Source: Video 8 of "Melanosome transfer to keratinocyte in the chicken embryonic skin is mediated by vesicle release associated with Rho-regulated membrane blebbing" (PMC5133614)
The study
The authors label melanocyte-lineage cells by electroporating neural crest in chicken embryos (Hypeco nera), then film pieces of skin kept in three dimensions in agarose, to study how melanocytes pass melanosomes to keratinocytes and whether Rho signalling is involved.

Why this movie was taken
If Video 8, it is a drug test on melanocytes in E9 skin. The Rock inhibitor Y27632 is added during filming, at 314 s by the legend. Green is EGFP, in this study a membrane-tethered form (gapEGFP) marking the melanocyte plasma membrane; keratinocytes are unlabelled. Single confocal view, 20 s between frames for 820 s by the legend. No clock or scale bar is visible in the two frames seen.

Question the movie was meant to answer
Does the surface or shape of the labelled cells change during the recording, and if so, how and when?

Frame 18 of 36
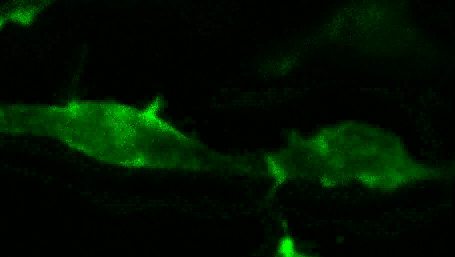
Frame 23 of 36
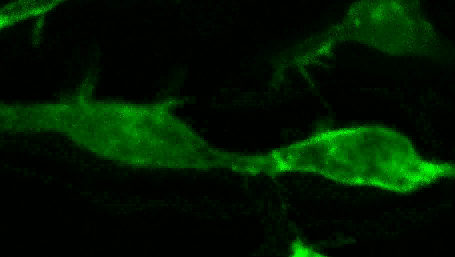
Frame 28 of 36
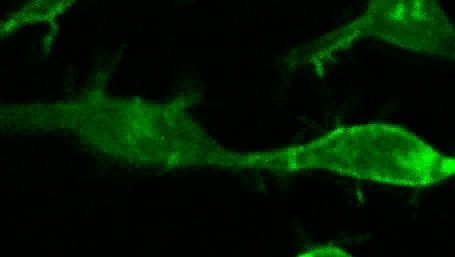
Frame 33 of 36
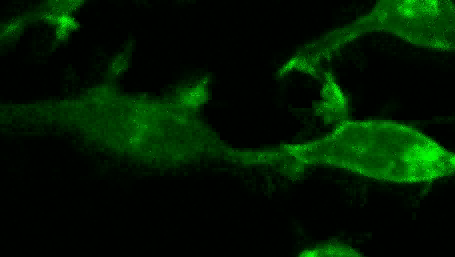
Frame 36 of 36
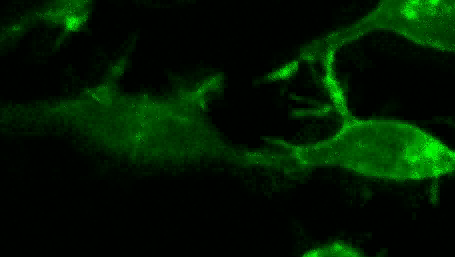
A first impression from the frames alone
Melanocyte-melanocyte link is probed by a thread, lost, and remade as a thick strand across the same gap. Seen: a faint thread from the upper cell runs to the shoulder protrusion (22-25) and fades in the middle; the shoulder protrusion widens into a flap (29-33) as the upper cell's tip loops and arches (30-33); by 35-36 a continuous bright strand spans the gap. Known: Rock inhibition commonly promotes protrusion. Inference: the thread may mark the site where a stable bridge is later built, perhaps because Rock-dependent contraction normally pulls such contacts apart. Homotypic bridging is not addressed by the background's melanocyte-to-keratinocyte question. Overlap in one plane could mimic contact.

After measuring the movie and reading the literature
Two pigment cells touch, part, then rejoin thickly
In one recording of chick skin treated with a Rock inhibitor, a thin thread from one pigment cell reached its neighbour and vanished from view, and two to three minutes later the neighbour grew a broad flap across the same gap that became a much thicker, brighter strand; this was seen once, in a single optical plane.

This is one event in one recording, in a single optical plane and without a vehicle control, so neither true contact nor a drug effect can be tested.

Two labelled melanocyte precursors in chick skin face each other across about 8 um after the Rock inhibitor Y27632 is added. The first reader saw a thread between them that was lost and remade as a thick strand. The pixels agree. The main file carries half of its gap blocks unchanged between frames and leaves a ghost thread after the real one had gone. The same recording exists as a cleaner file, s4.mov.

There, the upper cell extends a filopodium in frames 20-21 which bridges to a bump on the lower cell in 22-24. The link's weakest point is 9-13 grey levels against 1.5-1.8 in an empty strip, and background level in 26-29. The lower cell's protrusion, which never disappeared, then fills into a flap, climbs the gap, joins by 32 and narrows into a strand with a weakest point of 80. The strand is about twice as wide as the thread and unsaturated. The upper cell built the first link; mostly the lower cell built the second. Both end at roughly the same places after drift correction, using hand-read positions.

Some measurements limit this. The dark gap is only about 1-2 um long, so a tilted thread could hide; a second control strip was no longer empty in frames 31-36; and focus was changing after frame 13.

The simplest account is a filopodial contact lost as the cells shifted, then outgrowth from an existing protrusive spot. That spot appeared before the link was measurable, so a memory left by the contact is not needed.

The Rock explanation is weak. Of two thin threads in the field, both were lost under drug, and one already existed when the drug was added. Only one was remade. None of four other distinct movies shows the sequence, and none is known to be a drug test of this kind.

The paper reports that blebs stop and filopodia increase. Its Figure S4 shows the finished strand at 843 s without comment. Rock inhibitor increases nanotubes between retinal pigment epithelial cells, and filopodia and nanotubes, which this movie cannot separate, form differently. What is left as new is the order of events and the switch of builder in one pair: a real but ordinary example of known protrusive behaviour.

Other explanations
1. Overlap at different depths, or a thread leaving the plane rather than breaking (about 25 per cent). For: single plane; large focus jump at 12-13 with the upper cell regaining sharpness over 16-24; the missing piece is only about 1-2 um. Against: the parts either side are in view while the middle is dark, and the strand merges with both cells in 32-36.
2. Rock inhibition stabilises links that contraction would pull apart, the first reader's inference (about 7 per cent). For: the strand forms 7-8 min after drug. Against: 2 of 2 thin threads were lost under drug, and 1 of those 2 already existed in the frame of drug addition (bottleneck 14.5 at frame 13, control 1.0; 15.0 at 23; 1.5 at 24). That thread is also subject to focus and drift through a fixed window. No vehicle control.
3. The first contact leaves a memory that guides the second (about 8 per cent). For: same site. Against: the protrusion began at frame 21, before the link measured at 22, so it need not have been induced by contact; 1 of 2 lost threads was not remade.
4. Compression artefact: rejected for link and loss, which the clean copy shows; the faint thread in main-file frames 26-29 is an artefact (a check against).

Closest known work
Nearest opened: PMC11426248 (passages). Y-27632 for 24 h increases number and length of nanotubes between like cells (ARPE19). Same: Rock inhibitor and homotypic links. Differs: cell line in flat culture, counted across many cells; no thread-loss-rebuild sequence in the passages read. Left as new here: only the order of events and the switch of builder, in one pair of skin melanocyte precursors.
PMC5180355 (opened, a check, passages): filopodia and nanotubes form by different actin mechanisms; this movie cannot tell which the strand is.
PMC3791455 (abstract only): macrophage filopodia hold a bacterium and induce a local lamellipodium. Same thin-then-broad order; differs in being one cell and a bacterium, with the contact held.
PMC3367809 (abstract opening only): neural crest cells in chains make short-lived filopodial contacts.
PMC5133614 (source, opened): same recording.
Title and abstract searches found no report of this sequence in melanocytes; that is weak evidence of absence.

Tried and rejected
Testing loss in the main file failed: frozen blocks gave a false steady link in 26-29; replaced by s4.mov. s9 (20 frames, electroporated E9 cells; which of Videos 6 or 7 it is was not established): long filopodia near other cells, no thick strand following, judged by eye only. s3: one blebbing dendrite. s8: an E12 dendrite. s5: melanosome tracking, with a narrow dark process joining two cells, so links may also occur without drug (by eye). A sixth movie could not be opened (limit).

